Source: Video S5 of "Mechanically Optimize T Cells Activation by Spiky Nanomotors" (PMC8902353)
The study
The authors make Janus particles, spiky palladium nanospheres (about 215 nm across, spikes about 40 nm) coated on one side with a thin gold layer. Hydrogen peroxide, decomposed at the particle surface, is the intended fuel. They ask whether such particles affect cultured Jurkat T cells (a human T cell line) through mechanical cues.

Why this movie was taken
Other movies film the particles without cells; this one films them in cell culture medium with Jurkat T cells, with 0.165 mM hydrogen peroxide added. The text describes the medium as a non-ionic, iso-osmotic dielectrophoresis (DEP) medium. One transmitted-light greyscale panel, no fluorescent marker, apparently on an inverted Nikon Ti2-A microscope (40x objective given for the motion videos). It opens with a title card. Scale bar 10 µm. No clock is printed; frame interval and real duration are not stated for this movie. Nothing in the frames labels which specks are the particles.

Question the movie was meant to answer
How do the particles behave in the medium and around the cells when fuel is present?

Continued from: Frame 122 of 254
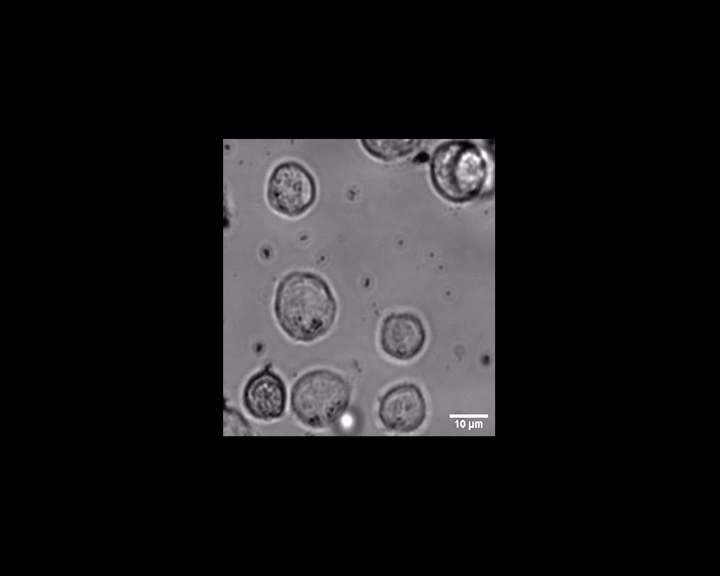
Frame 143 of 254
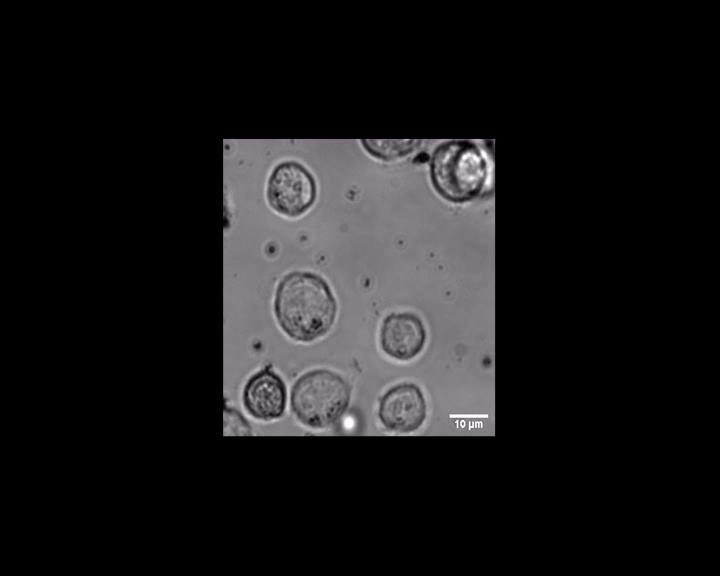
The largest net step this time belongs to the bigger of the two clumps between the upper-left Jurkat cells. It travels about 1.6 µm toward its smaller neighbour in successive moves of similar direction, and its outline goes from elongated to rounder. The smaller clump, only some 9 µm away, wanders and ends nearly where it began, so a local current carrying both is unlikely. The run is a hint of directed motion at most: thermal wandering often produces several aligned steps, and aggregates of randomly oriented Janus particles would partly cancel each other's thrust.

The smaller clump's tilted streak has become a compact dot again, which supports tumbling. By contrast, the elongated speck near the middle of the field keeps both its place and its tilt, as if bound to the glass.

The bright body swings out about 1.3 µm from the lower large cell, returns, then edges out again. The background light keeps the same rhythm, and both swings are smaller than at first, so this remains a fading vibration. No Jurkat cell changes its outline or granules, and no new contact forms.

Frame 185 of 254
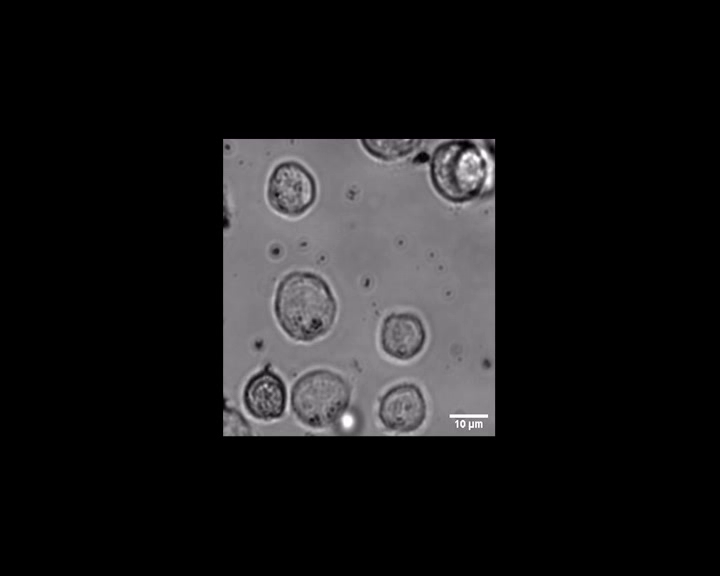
The vibration that swung the bright body has nearly died away, leaving the independent motion of the free clumps as the main activity. The bright body's swings beside the lower large Jurkat cell shrink below 1 µm as the background light steadies, and it ends only about half a micrometre or less from its earlier place. The clumps above the pointed cell and at the far edge also end within about half a micrometre. Their jitter does not shrink with the light, as expected if thermal motion, or weak thrust, sustains it.

The two clumps between the upper-left cells shift more. The bigger one ends about 1 µm further across, partly continuing its previous run. The smaller one drops about 1.5 µm toward the large cell below without reaching it, and turns from tilted to nearly flat, which supports a tumbling aggregate. Their paths diverge enough that one shared current does not explain both.

The cells keep their outlines and granules, and the glass-bound specks stay put. Without a no-peroxide control in this medium, modest fuel-enhanced motion cannot be excluded.

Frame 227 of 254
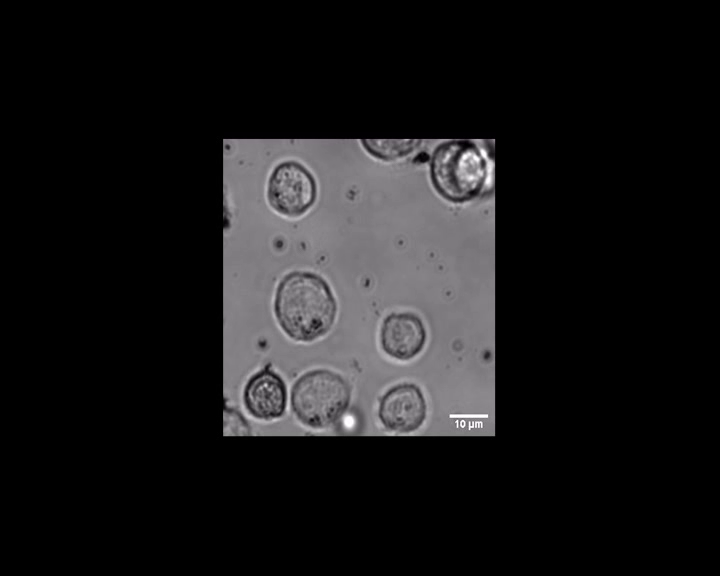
A small speck emerges from the edge of the upper-left Jurkat cell, the clearest close encounter between a particle-sized body and a cell so far. It first breaks the cell's bright rim (frames 204 to 208), clears it by about frame 217, and ends about 3 µm farther out. It leaves no strand and the membrane does not follow, so it was probably beside or under the rounded cell without firm adhesion. Whether it is a nanomotor or debris is not shown.

The far-edge clump and the bigger upper-left clump each end about 2 µm away the same way, and the ring-shaped object follows by about 1 µm. A weak flow could carry all three, but the smaller clump, only about 6 µm from its larger neighbour, has almost no net displacement, and the clump above the pointed cell moves about 1 µm in another direction. Independent wandering remains reasonable. The smaller clump turns from nearly flat to upright and keeps that tilt across several updates; such slow turning fits an elongated aggregate better than a single 215 nm particle, which should reorient within milliseconds.

The bright body hardly moves now that the light is steady. No cell outline or granule cluster visibly changes.

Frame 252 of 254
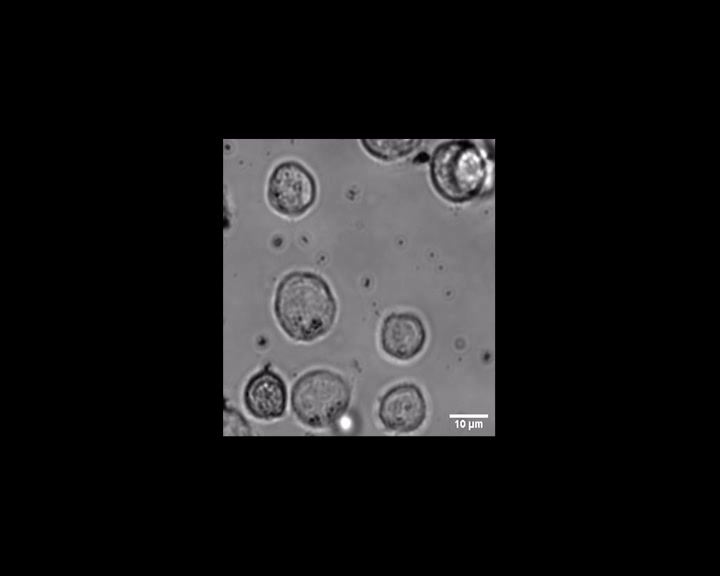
The speck that had left the upper-left Jurkat cell wanders back and meets its bright rim again by about frame 250, breaking the rim as it did on leaving. This return shows repeated, reversible approach rather than capture or escape; it may lie against the membrane or under the cell's curved side. The cell neither dents nor blebs there.

The loose clumps again fail to hold a common course. The smaller upper-left clump climbs about 1.5 µm away from the large cell below, while its bigger neighbour shifts about 0.7 µm. The far-edge clump and the ring-shaped object, which had recently travelled the same way, now step roughly half a micrometre in nearly opposite directions, so a steady current looks less likely. The smaller clump also leans one way, stands upright, then leans the other, which further supports a tumbling elongated aggregate. The bright body drifts slowly, about 1 µm, toward the lower large cell without denting it; the earlier rapid swings have stopped.

The cells reach the end without a visible response. The movie shows neither fuel-driven propulsion nor mechanical activation, though it cannot exclude enhanced diffusion or invisible signalling.

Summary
The system pairs Jurkat T cells with Pd/Au particles meant to turn peroxide decomposition into motion, which could load the cell membrane mechanically. The title card hides it until frame 51. No clock is given, so only frame numbers can be used.

From frame 51 to the end most cells stay round and intact-looking, moving less than about 0.15 µm. The kymograph crosses the vacuolated cell, whose edges run straight, so it neither swells nor collapses further; it only turns by about a degree.

Two kinds of motion surround the cells. The bright, out-of-focus body beside the lower large cell swings by up to 3 µm, every four image updates, and its swings fade by about frame 180. The transmitted light swings with the same rhythm in cell-free medium tens of micrometres away, so this is probably vibration of the light path or of the liquid above, not wandering or propulsion.

The dark clumps do not follow that rhythm. They jitter and change focus independently: the bigger upper-left clump ends about 4 µm away, while its smaller neighbour ends under 1 µm away but tumbles. Many specks never move, probably because they adhere to the glass. Thermal motion can explain the clumps; weak thrust or local flow could add to it.

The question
The movie answers it partly. It shows mobile clumps that wander without a lasting shared course (frames 95, 118, 252) and fixed specks between the cells. The bigger upper-left clump makes the most directed run (frames 122 to 185), but a random walk with its step size would travel this far fairly often.

Around the cells, the best encounter is a small speck that emerges from the upper-left cell's edge (frames 204 to 217), moves about 3 µm out, and is back at the rim by frame 250. A speck also slips into that cell's rim at frames 58 to 75; whether it is the same one is unknown. No cell dents, blebs or spreads, so contact, if real, is reversible and without visible effect.

The movie cannot show that peroxide drives the motion. It has no fuel-free control of its own. In the paper's cell-free movies, particles step about 0.3 to 0.4 µm per update without fuel and 0.5 to 0.6 µm with the same peroxide dose; the clumps here step 0.2 to 0.4 µm. That gives no sign of enhancement, but the real time intervals are unstated and aggregates diffuse more slowly, so it is not decisive. The specks are not identified as particles, and calcium entry or other activation would be invisible.

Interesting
1. Dark granules cluster at one side of two large Jurkat cells and stay within about 0.1 µm from frame 51 to the end. They could be internalised particles, surface-bound particles or ordinary vesicles. I am confident of the clustering but not of its identity. Z-stacks, electron microscopy with elemental analysis and particle-free cells would test this.

2. The small pointed cell is loosely held: its body creeps about 0.35 µm while glass-bound specks stay within a few hundredths of a micrometre on average, and its projection sways back and forth by about 0.3 to 0.5 µm several times through the movie. It may be a flexible membrane protrusion or a tethered aggregate. I am fairly confident of the swaying but not of its cause. Faster imaging with a membrane dye and actin inhibition would separate active movement from passive swaying.

3. One cell has a large clear compartment, yet its outline is stable. It may be vacuolated or dying, from handling, the low-salt medium, peroxide or particles. In other work, cells in low-conductivity sucrose solution lost 9% viability in 2 h and 38% in 4 h (PMC8645848), so the medium alone is a candidate. I am fairly sure the cell is abnormal, but the cause is unknown. Viability and annexin V staining across medium-only, peroxide-only and particle-only controls would test this.

